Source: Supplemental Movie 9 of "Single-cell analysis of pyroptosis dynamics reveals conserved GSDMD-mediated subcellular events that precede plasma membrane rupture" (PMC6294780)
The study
The authors trigger pyroptosis, a lytic cell death driven by inflammatory caspases, in primary mouse bone marrow-derived macrophages and follow single living cells by spinning disk confocal microscopy.

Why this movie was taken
It follows lysosomes. Macrophages expressing a functional NLRP1b allele were preloaded with LysoTracker (red; labels acidic organelles) and imaged in medium containing Sytox Green (green; stains DNA once the plasma membrane lets it in). Upper row: mock-treated cell. Lower row: cell given Bacillus anthracis lethal toxin (LeTx), which activates the NLRP1b inflammasome. Left: grey transmitted-light (DIC) image; right: fluorescence, maximum intensity projection. Time zero is the start of imaging. The clock runs from 00:00 to 02:36, read as h:min. The legend says one image every 3 min, but 157 frames over this clock suggest about 1 min per frame; the interval is therefore unsure. Scale bar 10 µm.

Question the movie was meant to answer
Does LysoTracker staining change over time in LeTx-treated cells compared with mock-treated cells, and if so, how is this timed relative to Sytox Green staining?

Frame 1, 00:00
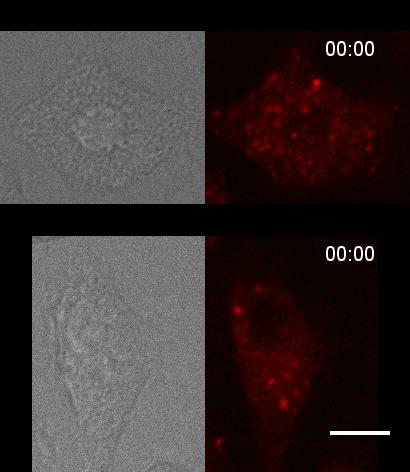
Both macrophages begin alive and sealed, with their acidic compartments still charged. A macrophage's lysosomes digest what it engulfs, and the V-ATPase keeps them acidic by pumping in protons; LysoTracker, a weak base, becomes protonated and trapped there, so its signal reports both the pH gradient and an intact lysosomal membrane. Puncta fill the cytoplasm of the mock-treated cell around an unstained nucleus. The LeTx cell, elongated and tapering, has a few bright puncta over a more diffuse haze that spares its nucleus. That haze could be small unresolved vesicles or ordinary cell-to-cell variation, so one frame cannot show that its lysosomes are already leaking.

From other work, the toxin's protective antigen delivers lethal factor from acidified endosomes into the cytosol, where this protease cleaves NLRP1b. The resulting inflammasome activates caspase-1, which cuts gasdermin D to release its pore-forming fragment. None of these steps is directly labelled here. Neither nucleus shows Sytox Green, so neither plasma membrane yet admits the dye in detectable amounts, and in DIC both cells are still flat and spread, without ballooning. The movie will test whether lysosomes lose their acidity or integrity before, with or after plasma membrane failure.

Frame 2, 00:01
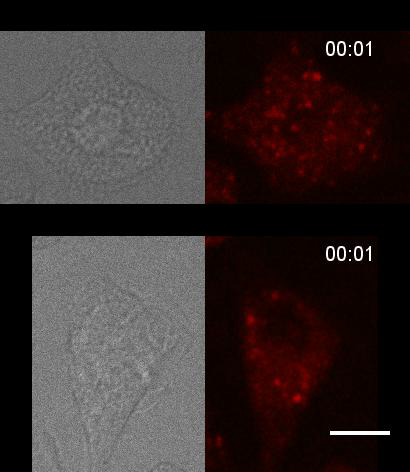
Both macrophages remain alive and keep their acidic compartments charged while they move organelles and reshape. The LeTx cell shifts its body sideways by roughly 2 µm, carrying its nucleus and brightest LysoTracker puncta along, while its tapering end and the neighbouring cells stay nearly in place, so stage drift alone is unlikely. The puncta above and below draw slightly closer together, suggesting that the body also shortens a little. Actomyosin-driven crawling or tension between adhesions probably explains this; one step cannot link it to the toxin.

In the mock-treated cell, acidic vesicles rearrange too, probably through motor transport along microtubules plus cell movement, and the side farthest from its small neighbour draws in. The LeTx cell's main puncta persist without clear dimming, and its haze still spares the nucleus, so there is no sign of lysosomal leakage or proton loss yet. Sytox Green remains absent from both nuclei, and neither cell balloons.

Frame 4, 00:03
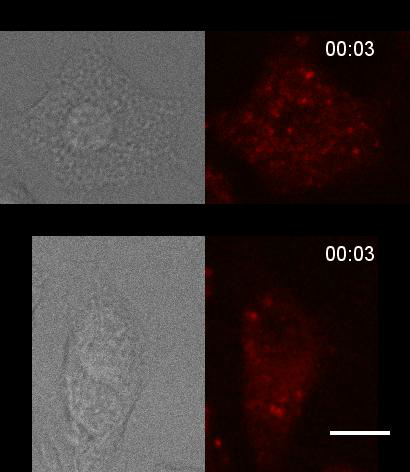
The LeTx-treated macrophage is narrowing while it stays sealed. Its flank on the side away from the brightest perinuclear puncta draws in by about 3 µm, the opposite flank barely moves, and its DIC outline becomes slimmer and more sharply edged. Actomyosin contraction with release of adhesions on that flank is the probable cause. A faint LysoTracker speck at the former corner may be a vesicle left in a retracting process. The acidic vesicles below the nucleus gather into a cluster and shift several micrometres toward the tapering end, so they move apart from the upper puncta; the body shortening suggested earlier has not continued.

The unstained nuclear zone looks smaller and less distinct, probably because the narrowing cell stacks cytoplasm over its nucleus in the projection. The puncta persist, so this is weak evidence for lysosomal leakage. The mock-treated cell also remodels its edges and redistributes vesicles, so motility alone does not mark intoxication. Neither nucleus takes up Sytox Green.

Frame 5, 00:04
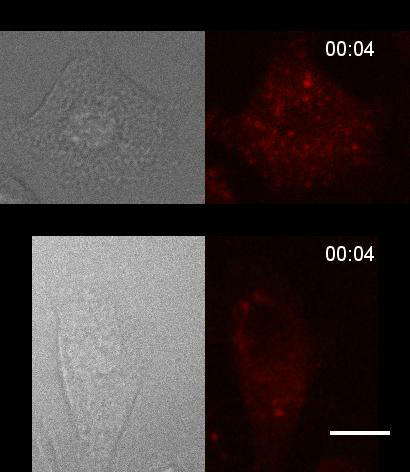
The LeTx-treated macrophage keeps moving as an intact cell, and the narrowing has paused. The flank beside its upper perinuclear puncta shifts outward by about 1.5 µm, carrying those puncta along, while the lower punctum and tapering end barely move. The upper body is therefore probably swinging on a still-attached tail, although a neighbour's punctum also shifts by about 1 µm, so some of this may be drift. The nucleus again stands out as a clear LysoTracker-free oval, supporting the earlier view that its blurring came from cell geometry rather than lysosomal leakage.

LysoTracker drops by about a third throughout this cell, and a neighbour's punctum dims as well, while the DIC field of this row brightens by about 30%. The mock-treated row, imaged separately, keeps its usual signal. A one-frame change in illumination or exposure explains this better than proton loss, so the single visible lower punctum is not evidence of lysosomal failure. The mock-treated cell retains bright puncta as one flank draws in. Neither nucleus takes up Sytox Green and neither cell balloons.

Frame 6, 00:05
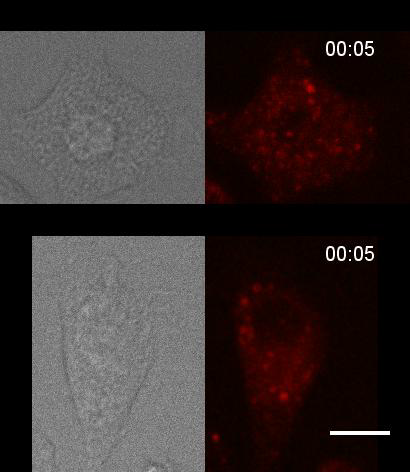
The LeTx-treated macrophage still holds its proton gradient: with illumination back to its usual level, LysoTracker returns to its intensity before 00:04 and resolves a chain of separate vesicles along one side of the nucleus and several more below it. The mock-treated cell's signal hardly changes over the same minute, so the LeTx cell did not re-acidify its lysosomes; they had stayed charged.

The narrowing has partly reversed. The upper flank opposite the vesicle chain extends about 2 µm while the chain stays nearly in place, so the cell is probably respreading there by actin-driven protrusion. A slender process is also visible at its upper end, though the poor contrast at 00:04 could have hidden it. The main lower punctum lies about 2.5 µm closer to the nucleus, fitting microtubule-based transport if it is the same vesicle. Neither nucleus takes up Sytox Green, and neither cell balloons.

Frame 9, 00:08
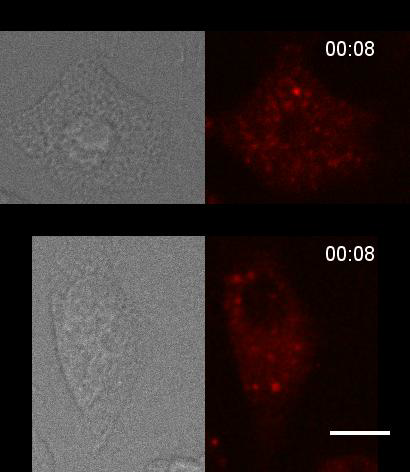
The LeTx-treated macrophage is shifting its body away from its tapering tail while its acidic vesicles keep their charge. After a brief sideways swing the other way, the body moves about 1.5 µm toward the flank bearing the perinuclear vesicle chain, and the nuclear end advances about 2 µm. A neighbour's punctum stays within about 1 µm, so drift alone cannot account for this. The tail narrows and fades in both DIC and LysoTracker, probably because actomyosin contraction is drawing cytoplasm forward as rear adhesions release; thinning or a focus change could contribute. The opposite upper flank has drawn back in, so the respreading at 00:05 was transient, and the slender process is no longer evident.

The vesicle chain, the main lower punctum and the LysoTracker-free nucleus all persist, arguing against widespread loss of acidity. The mock-treated cell likewise reshapes and redistributes its vesicles. Neither nucleus takes up Sytox Green and neither cell balloons, so this motility still cannot be attributed to pyroptosis.

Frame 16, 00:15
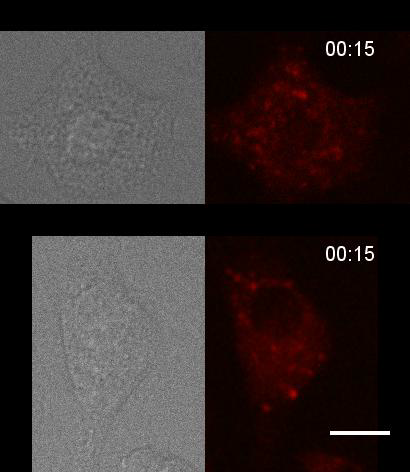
The LeTx-treated macrophage is still sealed and motile, and its lysosomes remain charged while its body swings back. The nucleus and the flank opposite the vesicle chain move roughly 1.5-2 µm away from the chain side, reversing the shift at 00:08, while the neighbour beyond the tail moves the opposite way, so drift is an unlikely cause. The upper chain now stretches into a pointed corner, probably vesicles held in a process that stays anchored as the body pulls away. A thin tail is still traceable in DIC, so the rear-adhesion release I suggested at 00:08 was probably overcalled.

Acidic vesicles line a rounder, clearer nuclear zone. The nucleus may have moved or flattened, but focus also varies, so this is not evidence of nuclear swelling. Two bright puncta persist near the tail, without progressive loss of LysoTracker. The mock-treated cell also regroups its vesicles around the nucleus. Neither nucleus admits Sytox Green and neither cell balloons; after 15 minutes of imaging, no lytic step is visible.

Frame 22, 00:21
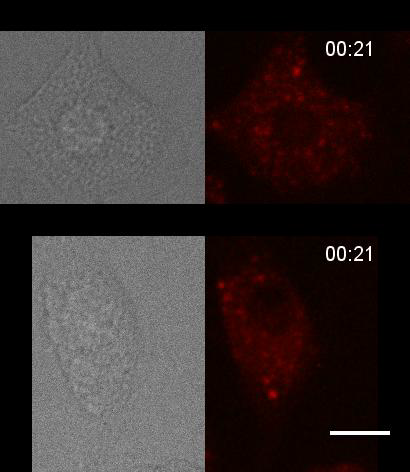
The LeTx-treated macrophage continues to crawl and reshape with its lysosomes still charged. Its body shifts about 2-3 µm toward the flank bearing the perinuclear vesicle chain, in fits and starts, while the neighbour beyond the tail moves further away; drift may add to this. The pointed corner I took for an anchored process is pulled in within two minutes, and its vesicles regroup along the flank that now leads. Local adhesion release and actomyosin contraction are the probable causes.

The two tail-end puncta close from about 5 to 2.5 µm apart, probably through vesicle transport plus narrowing of that end, and both keep their LysoTracker. The tail is hard to trace in DIC and the cell ends more bluntly, so it may have retracted or left focus; body width barely changes, arguing against rounding or swelling.

The mock-treated macrophage also redistributes its vesicles around a clear nucleus. Neither nucleus admits Sytox Green, so lysosomal acidity and plasma membrane integrity still hold in both cells.

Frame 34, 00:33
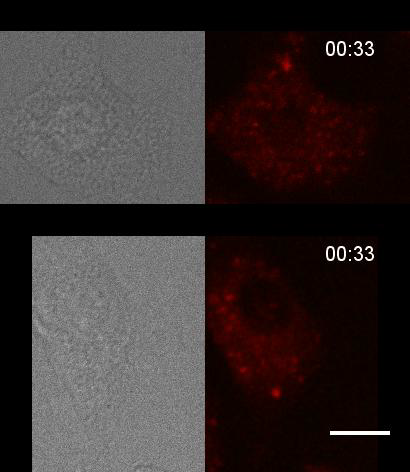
The LeTx-treated macrophage is respreading its tail half while its lysosomes stay charged. The cell body below the nucleus widens from about 13 to 17 µm, mostly within the first four minutes, and the two tail-end puncta separate from about 2.5 to 6 µm, as expected if they ride in cytoplasm that spreads sideways. Actin-driven protrusion is the probable cause; swelling would also widen a cell, but the body stays angular, without ballooning.

Acidic vesicles become more distinct along the leading flank, and the nucleus stands out as a clearer LysoTracker-free oval, probably because spreading thins the cytoplasm over it, though focus also varies. These changes argue against lysosomal leakage. In DIC, a curved edge newly appears beside that flank. It could be a ruffle, a small bleb or part of a neighbour, so it must persist before it counts as damage.

The mock-treated cell also reshapes and keeps its puncta. Neither nucleus admits Sytox Green.

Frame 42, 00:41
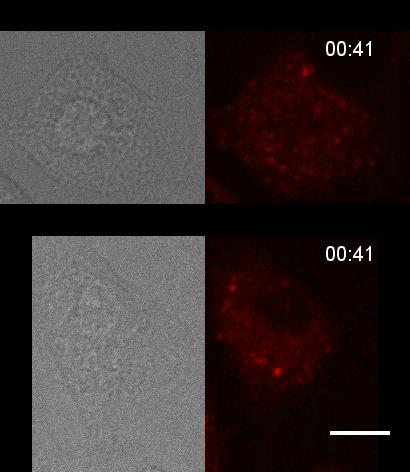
The LeTx-treated macrophage is becoming shorter and more compact while its lysosomes keep their charge. Its tail-end outline changes from tapered to broadly rounded. The brightest tail-end punctum moves about 3.5 µm toward the nucleus, mostly after 00:38, leaving cytoplasm beyond it, so vesicle transport probably adds to the shape change. Late in the interval the nucleus shifts about 3 µm away from the vesicle-chain flank, while the neighbour near the tail does not follow, so drift is an unlikely cause.

Actomyosin contraction with adhesion release could explain this compaction. It might also be an early rounding response, but earlier shape changes reversed and DIC shows no ballooning. The curved edge seen at 00:33 disappears within a minute or two, so it was not lasting damage.

Some chain puncta look less distinct, yet their visibility fluctuates as vesicles regroup, and the nucleus stays clear of LysoTracker. The mock-treated cell also draws in its upper process and keeps its puncta. Neither nucleus admits Sytox Green.

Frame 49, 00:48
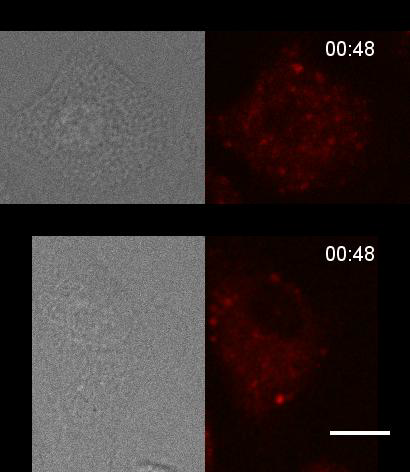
The LeTx-treated macrophage lengthens again while its lysosomes stay charged. Its tail half extends and tapers, and the distance from the nucleus to the brightest tail-end punctum grows from about 10 to 14-15 µm, in an early step and another after 00:46. Stage drift cannot change that distance. Renewed actin-driven spreading at the tail probably carries the vesicle outward, with microtubule transport perhaps adding to it. The compaction at 00:41 was therefore reversible, which weakens its reading as early rounding.

The vesicle chain shifts outward by about 1-2 µm along its flank, and a few acidic vesicles outline a clear nucleus. The small cluster beside the tail-end punctum has dispersed or left focus, but the main puncta and the cytoplasmic haze persist, so lysosomal acidity is not failing generally.

The mock-treated cell also regroups its vesicles without losing them. Neither nucleus admits Sytox Green and neither cell balloons, so plasma membrane failure remains undetected at 48 minutes.

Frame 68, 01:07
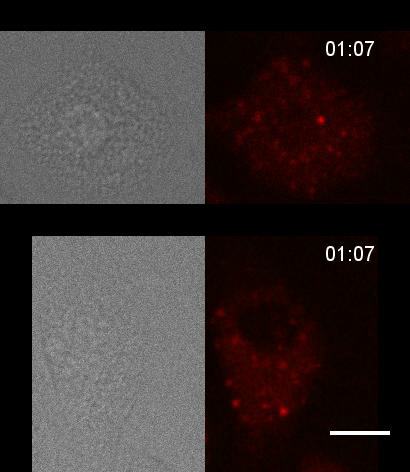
The LeTx-treated macrophage still transports charged acidic vesicles at 67 minutes, so it retains energy and a working proton gradient. Its brightest tail-end punctum, if it is the same vesicle throughout, closes about 9 µm on the nucleus between 00:55 and 01:02, in steps of up to 3 µm per minute. A bright flank punctum shifts only about 2 µm over the same time, and the other way. Shape change alone cannot explain that difference, so dynein-type transport along microtubules is likely. The punctum then turns round and travels about 8 µm back toward the tail by 01:07. From 01:04 flank puncta shift the same way, suggesting that the tail-half cytoplasm re-extends and carries them, perhaps aided by outward transport.

The nucleus moves about 2-3 µm toward the vesicle-chain flank and tailward as the nuclear end draws in, and it stays a distinct LysoTracker-free oval. This gives no support to widespread lysosomal leakage.

In the mock-treated cell, a bright vesicle likewise travels roughly 10 µm inward from the periphery, so such traffic is not toxin-specific. Neither nucleus admits Sytox Green, and DIC shows no ballooning.

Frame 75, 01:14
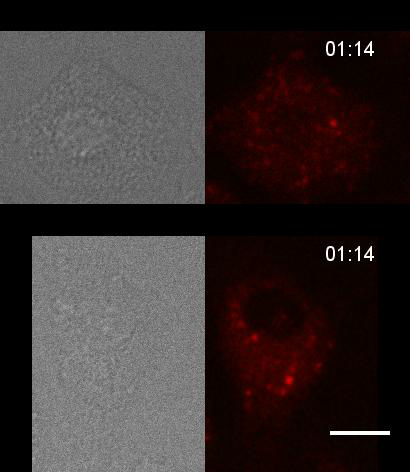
The LeTx-treated macrophage keeps sorting charged acidic vesicles inward, so at 74 minutes it still shows energy-dependent transport and no lysosomal failure. Its brightest tail-end punctum first sits about 15 µm from the nucleus. Between 01:12 and 01:13 it appears to jump roughly 3.5 µm nucleusward to join a smaller punctum, which barely moves, as does another on the flank. This selective movement fits dynein-driven transport, if it is the same vesicle, and the pair stays bright. They may be docking, but fusion is not resolved.

In the last minute the vesicle-chain flank draws in by about 2-3 µm and the nucleus shifts about 2 µm away from the tail. Local adhesion release with actomyosin contraction is the probable cause, as in earlier reversible retractions. A faint speck over the otherwise clear nucleus is probably a vesicle above or below it in the projection.

The mock-treated cell keeps its brightest vesicle, though its smaller puncta look less distinct, probably from focus. Neither nucleus admits Sytox Green, and DIC shows no ballooning.

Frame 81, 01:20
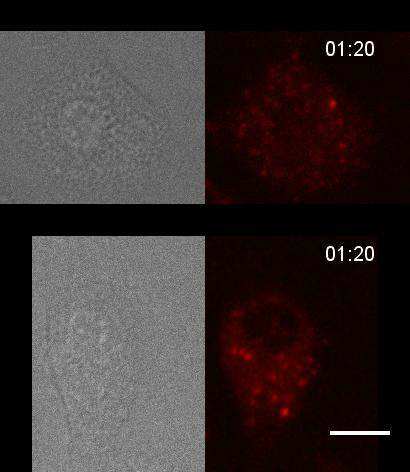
The LeTx-treated macrophage shifts its body tailward with its acidic vesicles still charged at 80 minutes. The nucleus and nuclear end move about 2 µm that way, reversing the last shift, while a neighbour's signal barely moves, so stage drift is unlikely. The flank puncta below the nucleus move about 3 µm and the brightest tail-end punctum about 5 µm, at roughly 1 µm/min. This graded displacement fits a cell stretching its tail half as it crawls, probably through actin-driven spreading there, with outward microtubule transport perhaps adding to the punctum's travel.

The vesicle pair lies side by side at 01:16, then shows one dominant punctum with smaller ones nearby, so neither fusion nor separation is resolved. More puncta become distinct in the tail half, probably from thinner cytoplasm or better focus, which argues against lysosomal leakage. The mock-treated cell's smaller puncta also sharpen, so their earlier dimness was not lasting loss. Neither nucleus admits Sytox Green, and DIC shows an elongated LeTx cell without ballooning.

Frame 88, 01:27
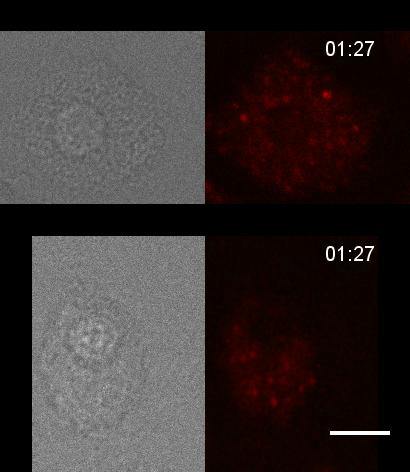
The LeTx-treated macrophage now begins to lose lysosomal LysoTracker while its plasma membrane still excludes detectable Sytox Green. Shape changes come first: by 01:24 DIC shows a more rounded, sharper outline, while the acidic vesicles remain bright. Between 01:24 and 01:25 the brightest tail-end punctum vanishes within one minute, whereas another punctum about 3 µm away keeps its signal. A focus shift is therefore unlikely; sudden rupture, proton loss or exocytosis of that vesicle would fit. The cell's total LysoTracker then falls to about half by 01:27, most steeply between 01:25 and 01:26 and first around the nuclear end, leaving a thinner haze and dimmer puncta. In DIC the nucleus is a compact, strongly textured disc from 01:26, perhaps through condensation or rounding, though focus may contribute.

The mock-treated cell keeps its LysoTracker unchanged, so general bleaching is unlikely. The wider loss could reflect lysosomal membrane permeabilization, known from LeTx-treated macrophages with a responsive NLRP1b (PMC2775945), or failing proton pumping as ATP falls. In other work, gasdermin D pores let in cations such as calcium (PMC5682879), so such a flux might precede Sytox Green entry here. LysoTracker alone cannot separate these causes, and the dimming still has to persist.

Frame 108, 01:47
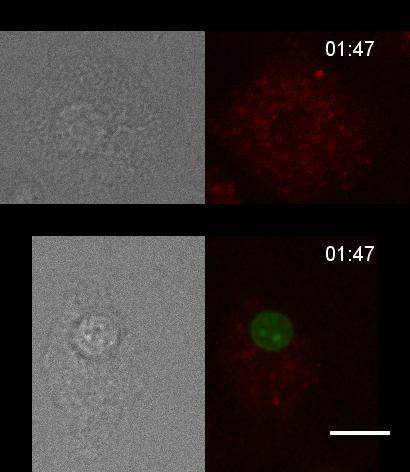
The LeTx-treated macrophage now balloons and its plasma membrane fails, minutes after its lysosomes began losing LysoTracker. A clear bubble without either dye emerges beside the nucleus at 01:28, about 5 µm across, reaches about 10 µm at 01:29 and 13-14 µm from 01:31, and fades from the DIC image after about 01:39. Water following ions through gasdermin D pores probably inflates it; other pyroptotic macrophages grow similar rounded membrane extrusions around the time dye enters and movement stops (PMC5682879). Its fading could mean rupture or thinning.

Nuclear Sytox Green first rises at 01:29 as the bubble swells, is clear by 01:34 and still brightens at 01:47. This gradual rise suggests restricted dye entry, perhaps through gasdermin D pores, though later rupture or slow DNA binding could contribute. The brightest nuclear spots are probably chromocentres, the AT-rich heterochromatin of mouse cells.

LysoTracker fades further, so the earlier drop was not a passing focus shift. A few dim puncta hardly move in 20 minutes, as expected if ATP and motor transport have collapsed. The nucleus stays a sharp-edged disc of about 7 µm, supporting real rounding or condensation, over flattened cytoplasm.

The mock-treated cell keeps its acidic vesicles, still moves them and excludes Sytox Green.

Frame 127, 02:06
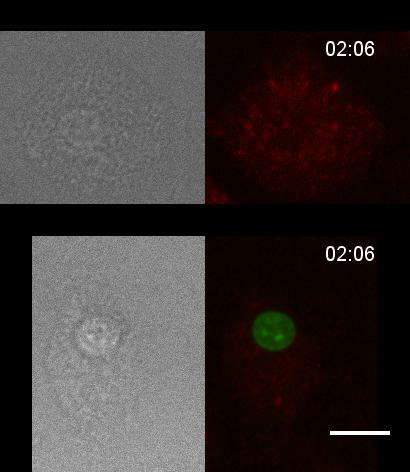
The LeTx-treated macrophage is now an inert, permeabilized remnant that loses more of its remaining LysoTracker and shows no recovery. Its dim haze and residual puncta fade gradually, leaving mainly one faint tail-end punctum. Without ATP to power the V-ATPase, residual proton gradients would probably run down. The last spot could be a still-sealed vesicle or dye held by lysosomal membrane; in other LeTx-treated macrophages, LysoTracker kept staining lysosomes for up to 30 minutes after death (PMC2775945). That punctum and the nucleus shift together by only about 0.4 µm, as expected from slight drift without active transport.

Sytox Green keeps entering, but more slowly: the nuclear signal rises by a further 40-45% by 02:05, so dye binding to accessible DNA is approaching equilibrium without having reached it. The nucleus stays a round disc of about 7 µm with the same probable chromocentres, so its DNA remains contained, without the fragmentation typical of apoptosis or further condensation.

The mock-treated macrophage keeps its acidic vesicles, moves its brightest one about 3.5 µm and still excludes Sytox Green, so imaging alone does not explain the LeTx cell's collapse.

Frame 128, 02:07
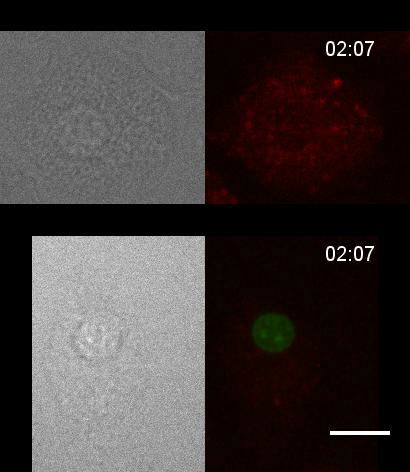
The LeTx-treated macrophage shows no new biological step in this minute and remains a permeabilized remnant. Its nuclear Sytox Green and its residual tail-end LysoTracker punctum both dim by a third or more, while the DIC field of this row brightens and the mock-treated row is unaffected, just as at 00:04. DNA release or renewed lysosomal failure would not dim two unrelated dyes together, so a change in illumination or exposure is the likely cause. The chromocentre-like spots stay nearly as distinct against the rest of the nucleus as before, which argues against loss of focus as well as DNA loss. The nucleus keeps its round, roughly 7 µm outline, so its DNA still appears contained. It and the punctum shift by only about 0.3 µm, again fitting passive drift rather than transport.

The mock-treated macrophage still excludes Sytox Green and keeps its acidic vesicles. Its brightest one lies nearly 1 µm farther outward and several peripheral puncta become more distinct, though a step this small could combine vesicle movement with cell motion or focus.

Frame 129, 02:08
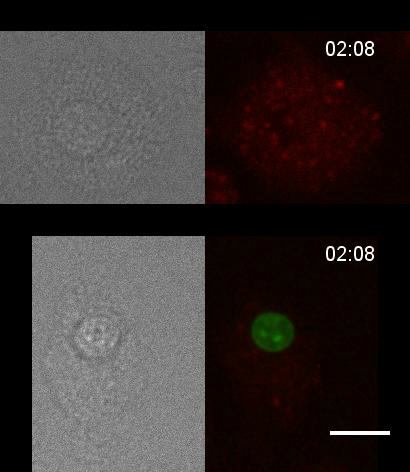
The LeTx-treated macrophage takes no new step and remains a permeabilized remnant with its DNA still contained. Nuclear Sytox Green and the residual tail-end LysoTracker punctum brighten again as the DIC field returns to its usual level. This supports an illumination or exposure change at 02:07 rather than DNA loss or final lysosomal discharge. The punctum's return does not show re-acidification, since two unrelated dyes recover together and the surrounding cytoplasm stays nearly empty of LysoTracker.

The nucleus keeps its round, roughly 7 µm outline, and flattened granular cytoplasm is faintly traceable around it. The dead cell has therefore probably left an attached, collapsed body rather than dispersing. The nucleus and punctum barely move, as expected without active transport.

The mock-treated macrophage retains many charged vesicles around a dark nuclear zone and excludes Sytox Green. Its brightest vesicle shifts well under 1 µm, too little to distinguish transport from cell motion.

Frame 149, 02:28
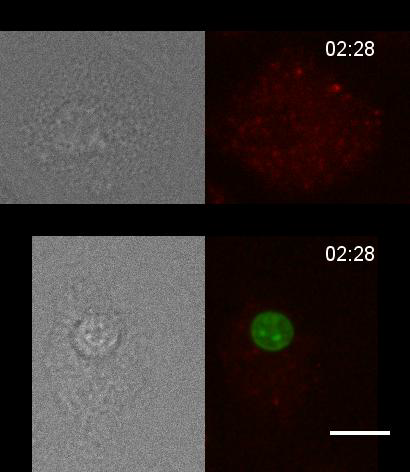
The LeTx-treated macrophage stays a permeabilized, immobile remnant for another 20 minutes, with no sign of membrane repair or lysosomal recovery. Nuclear Sytox Green creeps up by roughly another 15% from 02:09 and flattens toward the end, so dye binding is only now nearing its plateau. The nucleus keeps its round, roughly 7 µm outline and the same chromocentre-like spots, so its DNA still appears contained long after the membrane failed; in other pyroptotic macrophages, too, nuclei and lysosomes stay inside the corpse (PMC10611922). The residual tail-end LysoTracker punctum is faint but still detectable. It moves with the nucleus by only about 0.2 µm, as expected from drift. Its persistence fits a sealed vesicle slowly losing protons or dye held on debris, which this movie cannot separate.

The mock-treated macrophage remains alive: its edges reshape, vesicles regroup around a nucleus that stays unstained by Sytox Green, and its small neighbour draws away. Its smaller puncta blur by 02:18, sharpen at 02:21 and soften again, so focus probably explains most of that change, though modest bleaching or dye loss could add to it. Nothing resembles the LeTx cell's abrupt lysosomal collapse.

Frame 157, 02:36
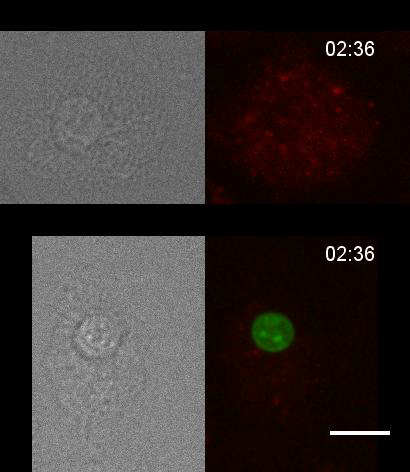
The LeTx-treated macrophage ends the recording as a stable, permeabilized remnant. Its nucleus keeps its roughly 7 µm outline, chromocentre-like spots and near-plateau Sytox Green, so its DNA still appears contained about an hour after dye entry began. The faint tail-end punctum remains, moving only about 0.2 µm, as expected without transport.

The mock-treated macrophage still excludes Sytox Green. Its peripheral vesicles rearrange from minute to minute while the brightest shifts about 0.5 µm, and many puncta surround its nuclear zone, so its lysosomes remain charged.

In this LeTx cell, LysoTracker therefore falls by about half at 01:25-01:27, a few minutes before a membrane bubble appears at 01:28 and nuclear Sytox Green becomes detectable at 01:29-01:30. Lysosomal failure probably belongs to the terminal phase, perhaps following ion flux through gasdermin D pores too limited to reveal Sytox Green entry. The order does not show that lysosomes cause lysis, nor whether they ruptured or only lost acidity; a released luminal tracer and a pore reporter would help.

